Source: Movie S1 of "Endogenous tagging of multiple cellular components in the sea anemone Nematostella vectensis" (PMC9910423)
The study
The authors use CRISPR/Cas9 with short-homology PCR donors to insert fluorescent protein tags into the animal's own genes in Nematostella vectensis, and then look at where the tagged proteins are and how they behave in living embryos and polyps.

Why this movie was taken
It is the live imaging of the myosin heavy chain line, used to follow the contractile machinery while a polyp moves its body. One non-anaesthetised primary polyp carries the mhc::mNG knock-in, so myosin heavy chain is tagged at its C-terminus with mNeonGreen (shown in grey; brighter means more tagged protein in view). The paper uses rows of longitudinal muscle as landmarks for measurements. Single panel, filmed with a custom-made light microscope. The printed clock runs from 0.00 to 25.96 s over 12 frames, about 2.4 s apart if evenly spaced. Scale bar 100 µm. The paper does not state which end of the polyp is which in this view.

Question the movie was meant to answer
How does the body shape change over time, and how is the tagged myosin distributed along the body as it does so?

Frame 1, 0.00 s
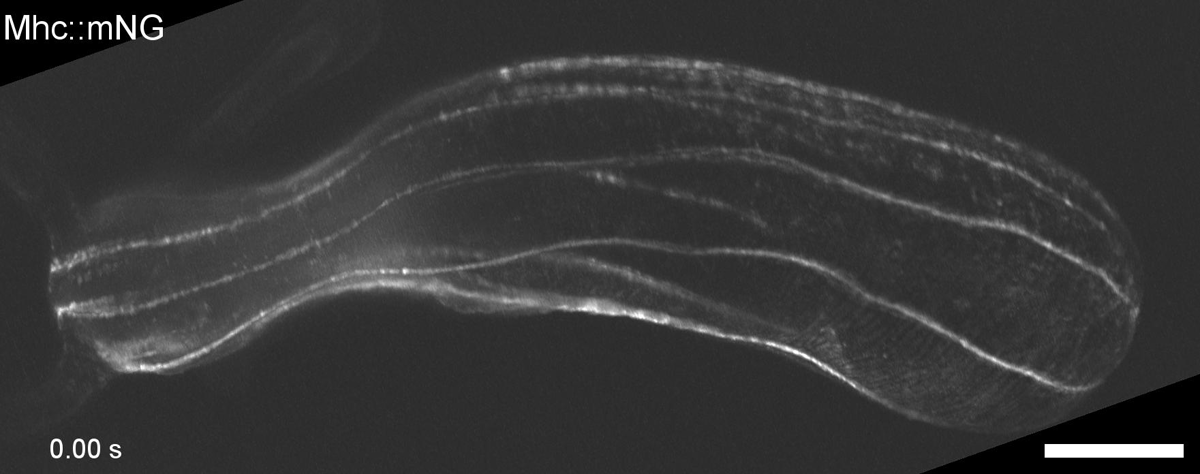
This primary polyp is a muscular tube around a water-filled gut, with no skeleton other than that fluid. In Nematostella, muscle is built from epithelial cells with contractile bases. Longitudinal muscles along the eight mesenteries shorten or bend the column, while circular muscle narrows it. With the mouth closed, the trapped fluid lets each set stretch the other. Myosin heavy chain, the motor that pulls on actin, carries mNeonGreen from its own locus, so the signal shows where the motor is and how densely it is packed in view, not how hard it pulls. The movie asks how this machinery is redistributed as an unanaesthetised animal moves.

At the start the polyp is extended, roughly 0.8 mm long, and gently arched. Its longitudinal rows are thin, well separated and mostly smooth, as expected of muscle that is not strongly shortened. They run toward the broad, rounded end, where fine transverse striations are probably circular fibres. Fainter, broader bands between the rows may be deeper retractor muscle in the mesenteries. The column is narrower at the other end, perhaps from local circular tone. Myosin is brightest along the concave flank, which could mean one-sided shortening, but muscle seen edge-on would also look brighter. One frame cannot separate these.

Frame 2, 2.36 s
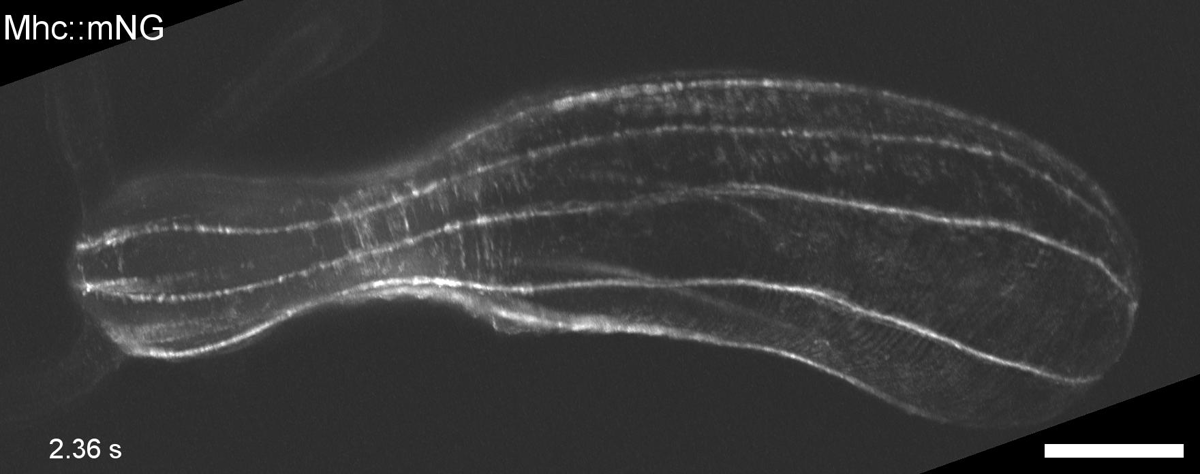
The polyp is contracting a ring of circular muscle around its column, at the junction between the narrow end and the broad trunk. Transverse myosin strands barely visible there before now stand out between the longitudinal rows, and this stretch of column is roughly a fifth narrower. Two seconds is too short for new myosin to explain this; existing fibres have probably shortened, thickened and crowded together, though a shift in focus could add some brightness. The rows crossing the ring have become brighter and beaded, consistent with local longitudinal shortening or with wall puckering.

The narrow end itself has barely changed: it still swells to about 140 µm beyond a neck of about 100 µm, as it did at the start. The new ring therefore extends an existing neck into the trunk and does not yet inflate the end beyond it. That end has drawn in slightly, by about 20 µm. Faint processes beside it look like tentacles, so it is probably the oral end. The ring could be the start of a peristaltic wave, but its travel is not yet shown. The mid-trunk concave flank has dimmed while the arch persists, so its earlier brightness was probably partly due to viewing angle.

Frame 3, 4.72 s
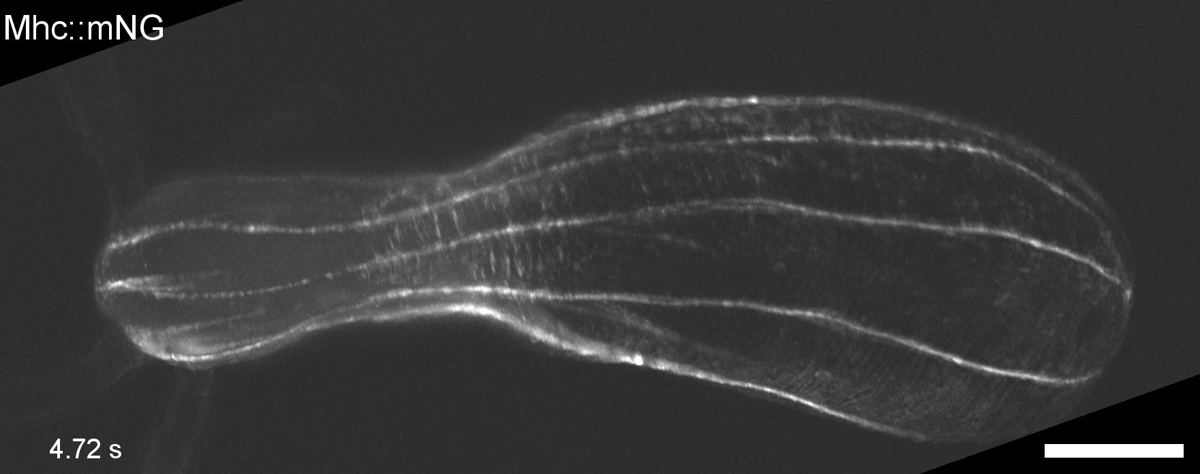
The circular contraction is shifting toward the broad trunk, supporting the peristalsis idea, though not all of that shift is travel. The transverse myosin strands now centre roughly 30 to 40 µm further from the probable oral end. The most distinct ones look like the same fibres carried about 20 µm, as the oral end also draws in by some 13 µm. The rest looks like real progression: strands nearest the oral end have faded, while faint ones now appear well into the trunk. Circular cells behind are probably relaxing as others ahead shorten.

The waist is no tighter, and is perhaps slightly wider, so the squeeze is moving rather than deepening. Just beyond it the trunk has swollen by nearly a tenth on its concave side, and a small wall fold there has smoothed out, as expected if displaced gut fluid stretches the wall. The whole polyp is only about 2% shorter, so longitudinal shortening is slight. The trunk rows stay smooth, with beading confined mainly to the neck.

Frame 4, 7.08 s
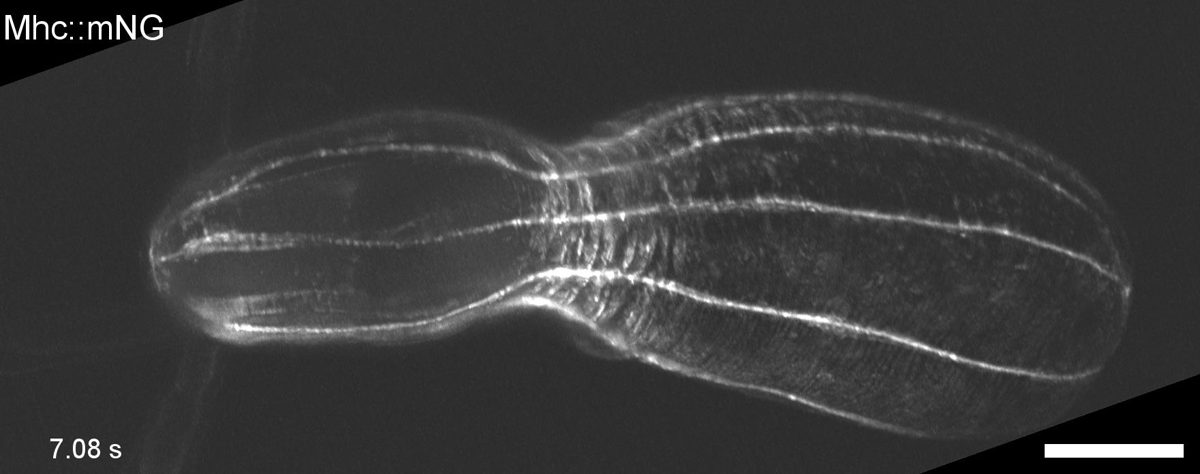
The circular wave has now clearly moved into the trunk, leaving a relaxed oral chamber behind it. The band of transverse strands lies about 95 µm further along, and the narrowest section has moved at least as far. Since the oral end was pulled in only about 40 µm while the far end stayed put, tissue displacement cannot explain this. Trunk wall that was wide at 4.72 s is now pinched by roughly a fifth to a quarter, and its transverse myosin strands are brighter, thicker and more numerous, probably because circular fibres are newly shortening and bunching there.

Behind the ring these strands have almost vanished, and the formerly narrow neck is nearly half as wide again. Its circular muscle has probably relaxed, letting gut fluid refill it through the still-open waist, though the flow itself is not visible. Inside this chamber the square inner end of a sleeve now shows, about 150 µm from the tip. It is probably the pharynx, which supports the oral identification.

Longitudinal shortening now contributes more: the polyp is about 5% shorter, the rows are bright and knotted at the ring, and the adjacent wall bulges into folds, as expected of local compression. The far trunk rows remain smooth.

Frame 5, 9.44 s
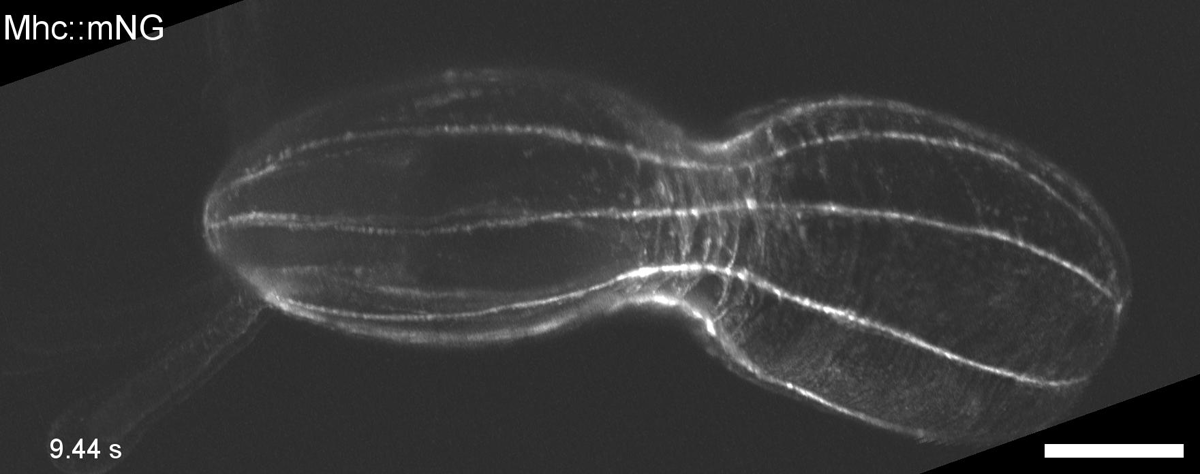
The circular wave keeps travelling toward the far end, at a similar pace or slightly slower: the narrowest point has moved about 100 µm and the band of transverse strands nearly 80 µm, while the oral end drew in only about 40 µm and the far end stayed put. Much of this is therefore real progression, probably with circular cells ahead shortening as those behind relax. Wall that was broad at 7.08 s is now pinched about as tightly as the old waist, and the oral chamber, nearly free of transverse strands, is longer and about a fifth wider. The trunk ahead has lost length without widening to match, so gut fluid is probably being forced back through the open waist.

The ring's myosin strands are now thinner, longer and sparser despite the similar squeeze, so their brightness is a poor gauge of force; focus or different fibres could explain it. The rows' bright, thickened stretch moves with the ring, suggesting local compression. The polyp shortened another 6%, so longitudinal muscle is probably helping. A hollow tentacle is now clear beside the narrow tip, strengthening its identification as oral.

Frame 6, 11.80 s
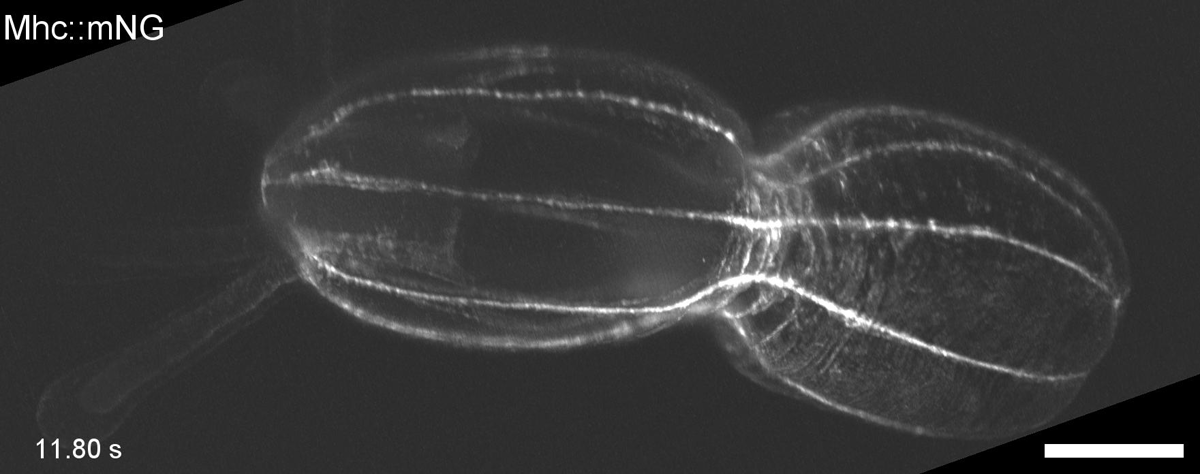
The circular wave slows as longitudinal shortening takes a larger part. The waist has moved only about 40 µm, less than half its previous step, and the oral end was drawn in by a similar distance. Much of that travel could be tissue carried toward the still-fixed far end, so new progression is uncertain. The oral chamber kept its length but widened by about a tenth, while the trunk beyond the ring became shorter. Gut fluid has probably kept passing back through the waist.

The ring is about as tight as before, but its myosin strands now occupy a shorter, brighter band under a sharp fold, where the swollen oral wall overhangs the neck. Axial compression probably crowds these fibres. The rows are thick and bright through the ring, and bright knots now extend into the trunk, consistent with spreading longitudinal shortening.

Inside the oral chamber, the sleeve that is probably the pharynx is sharper than before, perhaps coming into focus or standing clear of the swollen wall. It has kept its length, ending about 145 µm from the mouth, so the body wall is changing shape around a pharynx that is not itself shortening much.

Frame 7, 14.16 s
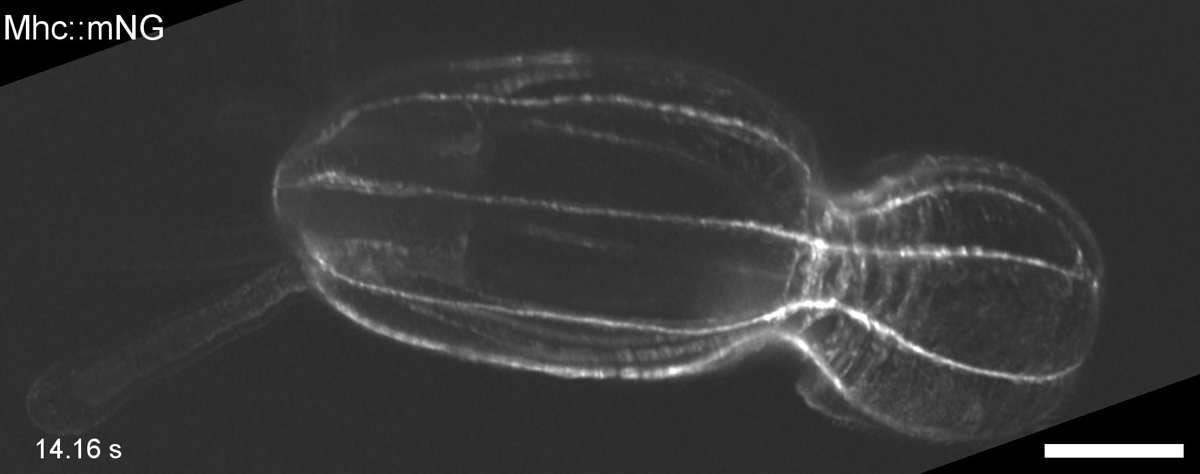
The circular wave is advancing again and emptying the aboral bulb into the oral chamber. The waist moved about 50 to 60 µm, while the oral end drew in only about 10 µm and the previously fixed far end pulled back toward the mouth by about 20 µm. Tissue being carried along cannot explain this, so fresh circular fibres ahead are probably shortening. At the waist, slightly tighter than before, strands look coarser and more separated and reach into the bulb, while very few remain behind it.

The bulb is over a quarter shorter and somewhat narrower, whereas the oral chamber is about a seventh longer and slightly wider. If the body is roughly round in section, the bulb has lost almost 4 nl and the chamber gained about 3 nl, with the whole unchanged within a few percent. This fits gut fluid passing through the still-open waist; a small loss through the mouth cannot be excluded. The polyp shortened another 5%, and the bulb's wrinkled wall suggests longitudinal muscle is now pulling up the far end.

Cross-banded strips, fainter before, are now clear along the oral flanks. The bands are roughly 10 µm apart, much too coarse for sarcomeres. They may be mesenterial retractors pleating as they shorten, or deeper muscle coming into focus.

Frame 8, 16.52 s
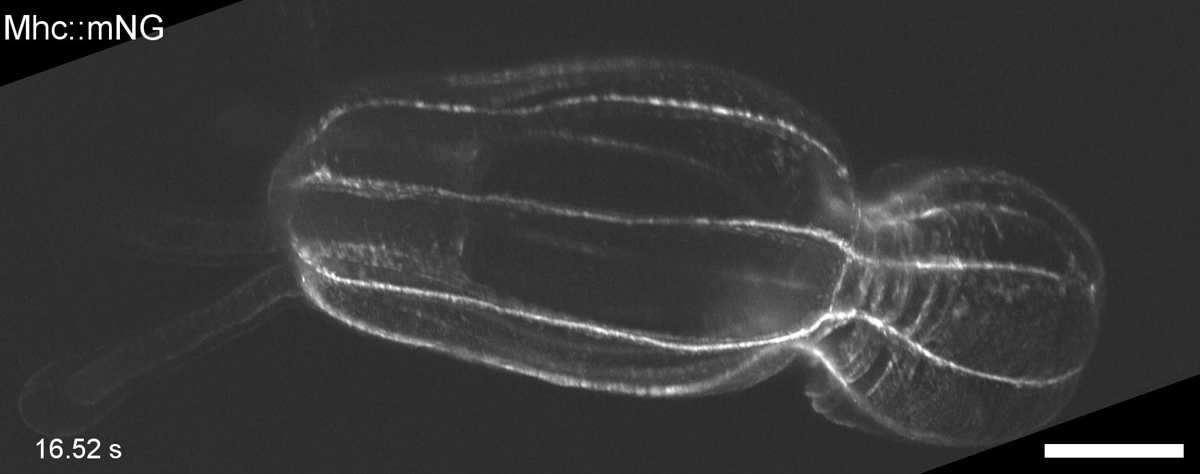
The circular wave is still creeping toward the aboral end, but overall shortening has paused. The waist moved only about 15 to 20 µm with no obvious further tightening. Knots on the rows just ahead of it seem to have been carried roughly 10 to 15 µm the same way, so little of the movement need be new progression.

The polyp is now about 1% longer, a change too small to show real re-extension, but it breaks the run of shortening. Net longitudinal pull has probably eased or is balanced by fluid pressure. The oral chamber lengthened by about 4% and widened slightly, while the bulb lost about 5% of its length at almost unchanged width. The chamber's estimated volume is up by just under a tenth, as expected if gut fluid is still passing through the waist, but more slowly.

At the ring's trailing edge, the dense myosin cluster has given way to one thin strand. Separate curved strands extend into the bulb, consistent with relaxation behind and shortening ahead. On the oral flanks the outer strips have dimmed, but cross-banding persists and is clear beside the pharynx, so it does not vanish when shortening stops.

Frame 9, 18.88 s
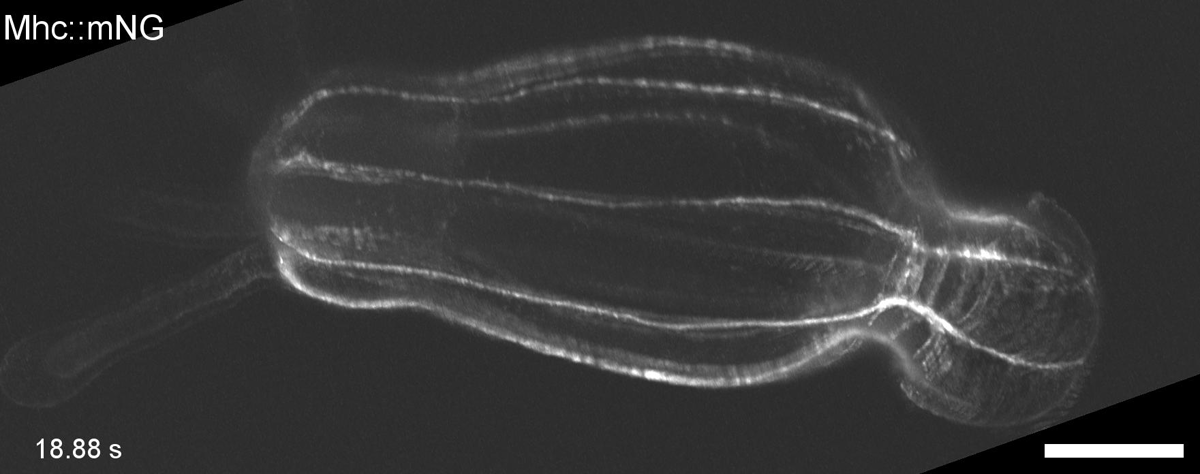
The polyp is now beginning to re-extend while its aboral bulb keeps emptying. The oral end has advanced about 13 µm with the aboral tip nearly fixed, making the body about 2% longer and giving weight to the slight lengthening in the previous interval.

The waist moved another 40 to 60 µm, again without obvious tightening. Recognisable row knots and the trailing myosin strand seem to have moved about 30 to 40 µm with it, so much of this was probably tissue carriage, with only modest new wave progression. The bulb lost at least a quarter of its length and also narrowed, while the oral chamber lengthened by about an eighth, as expected if transferred gut fluid is stretching its relaxing longitudinal muscle. Ahead of the ring, the rows are thick and knotted, suggesting continued local shortening.

The body has also narrowed by about a seventh near the inner end of the pharynx. The pharynx itself has not lengthened, so simple stretching of this region is a poor explanation. A second circular contraction could be starting, but clear transverse myosin strands are missing, and bending remains possible.

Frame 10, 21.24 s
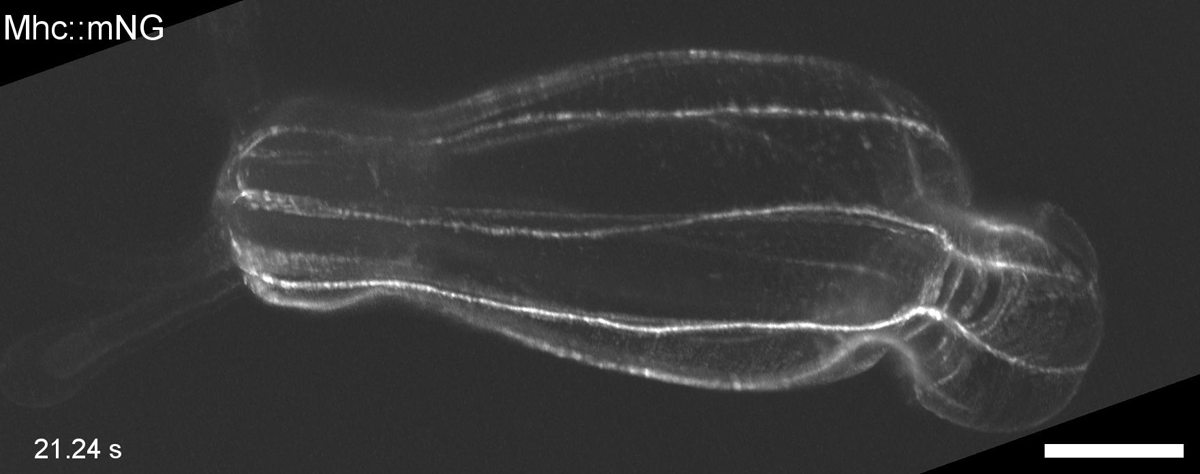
The polyp is re-extending faster, and a second circular contraction near the pharynx now looks more likely. The oral end advanced about 24 µm while the aboral tip barely moved, making the body about 4% longer. The neck behind the mouth narrowed by roughly another fifth, with both flanks drawn in, which favours a circumferential squeeze over bending. Distinct transverse myosin strands are still missing there, so passive stretch, or fibres out of focus, remains possible.

The rear of the oral chamber has swollen and now overhangs the waist, while its maximum width changed little. Gut fluid is probably being pushed backward from the narrowing neck, as well as forward from the bulb, which lost about another seventh of its length.

The old ring moved about 20 to 25 µm, but its strands and row knots moved almost as far. It is mostly being carried aborally with the expanding chamber, with little new wave progression. The trunk rows remain mostly smooth, fitting relaxing longitudinal muscle.

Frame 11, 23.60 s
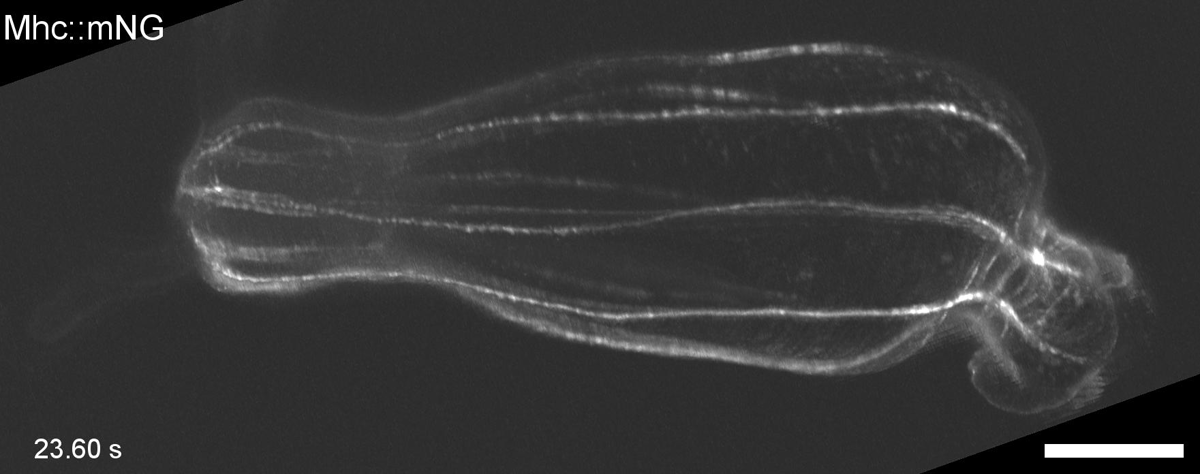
The aboral bulb is now collapsing as its remaining fluid is squeezed out, and the polyp re-extends faster. The body is about 7% longer, mainly because the mouth end advanced about 28 µm. At the aboral end, a small new lobe reaches about 30 µm beyond the old outline while the main rounded lobe moved only about 10 µm, so part of that gain is the bulb's change of shape and not a bodily push. The oral chamber lengthened by more than a tenth with its maximum width nearly unchanged, as expected if incoming gut fluid stretches relaxing longitudinal muscle.

The waist moved roughly 40 to 55 µm without clearly tightening, while knots and bends on the rows moved roughly 30 to 40 µm. Carriage dominates, but the wave may have resumed some progression. Its broad trailing band has given way to thin strands lying on the swollen chamber wall, suggesting relaxation behind. Beyond the waist, the bulb is about a third shorter and crumpled into lobes, and a compact myosin knot probably marks crowded, folded row muscle.

The neck narrowed only by about a tenth more, still without distinct transverse strands, so passive stretch now competes strongly with a second contraction.

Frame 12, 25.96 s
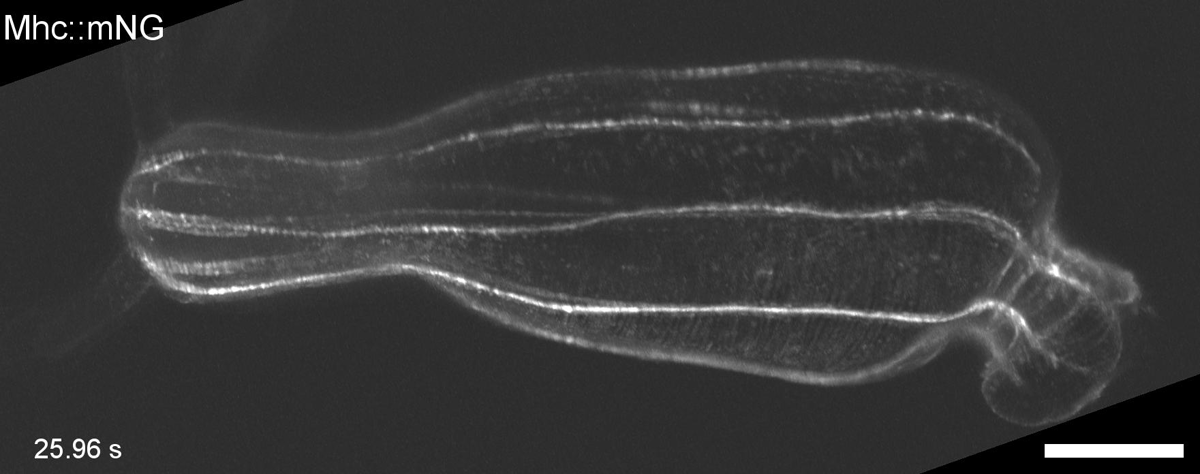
The polyp is now re-extending mainly by pushing its mouth end forward, while emptying of the aboral bulb has stalled. The mouth advanced about 40 µm and the aboral tip only about 5 µm, making the body another 7% longer, though still short of its starting length. The waist moved only about 10 µm without tightening, so the circular wave has nearly stopped. Beyond it, one lobe is rounder and smoother and the compact row knot has dimmed, suggesting the muscle there is unfolding, perhaps with a little fluid retained or returning.

The mouth region and neck narrowed by 5 to 10% as the chamber's maximum width held steady, and the inner end of the pharynx now lies about a tenth further from the mouth. Stretch could explain narrowing of this size, with pressurised gut fluid probably extending relaxed longitudinal muscle. Fine transverse myosin striations now show across the chamber wall, perhaps from circular tone limiting its girth, or from focus.

Cross-banding on the oral strips is still clear during extension, so pleating from shortening cannot be its only cause.

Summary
The polyp moves by playing circular and longitudinal muscle against the fluid in its gut. At 0.00 s it is extended, about 0.8 mm long, with thin longitudinal myosin rows. By 2.36 s circular fibres form a bright ring at the inner edge of the narrow, probably oral, end, and the waist then travels aborally. Tissue carriage explains part of that travel, but between 4.72 and 9.44 s the ring clearly outruns the tissue, moving at roughly 30 to 40 µm/s as in a peristaltic wave; later it slows. Longitudinal shortening joins in, and by 14.16 s the polyp has lost about a quarter of its length. The oral chamber widens as the bulb ahead of the ring shrinks. Taking the body as round, its total volume stays near 18 to 19 nl while most of it shifts to the oral side, so fluid probably passes back through the open waist.

After a pause at 16.52 s the polyp re-extends. By 25.96 s it has regained more than 90% of its starting length and the aboral bulb has collapsed into lobes. Fluid pressure probably stretches the relaxing rows, while the neck narrows again.

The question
The body changes from a long tube to a short, two-chambered form, then lengthens again with a narrow neck and crumpled aboral end. Myosin stays in longitudinal rows throughout; within them, bright, knotted stretches accompany the ring. Transverse strands are prominent at the waist, sparse behind it from 7.08 s onward, and finely spread over the re-extended chamber at 25.96 s. This is best explained by fibres crowding and thinning as tissue deforms, since seconds are too short for new myosin.

The movie answers the shape question clearly but myosin distribution only partly: focus, viewing angle and movement during exposure affect brightness, and brightness does not measure force.

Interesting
First, the waist travels without steadily tightening, staying about 100 to 140 µm wide, and the chamber behind it enlarges. The wave may move gut fluid toward the mouth through an open ring, mixing it rather than sealing it off. A pressure-sensitive aboral opening has been described in Nematostella polyps (PMC13089338), but the steady total volume gives no sign of a large loss here by either end. I am fairly confident of the volume shift, less of the route; tracer beads in the gut would show it.

Second, the neck narrows by about 45% from 16.52 s to the end, to a girth close to that at 0.00 s. The pharynx inside it lengthens by only about a fifth, mostly at the end, so stretch alone probably does not explain the narrowing and some circular tone is likely. Yet no bright transverse strands appear there, nor did they in the equally narrow neck at the start, so this may be the resting posture and not a second wave. Confidence is low to moderate; longer recordings with calcium imaging in circular muscle would test it.

Third, cross-banding on the oral strips is visible during shortening (14.16 s), the pause (16.52 s) and extension (25.96 s), with bands roughly 10 µm apart. Cnidarian epitheliomuscular cells mainly contain smooth myofilaments (PMC5253434), and this spacing is far too coarse for sarcomeres, so these are probably folds or bundled fibres of the retractors. Confidence is moderate; fast volumetric imaging with an actin or membrane marker, plus electron microscopy, could distinguish them.

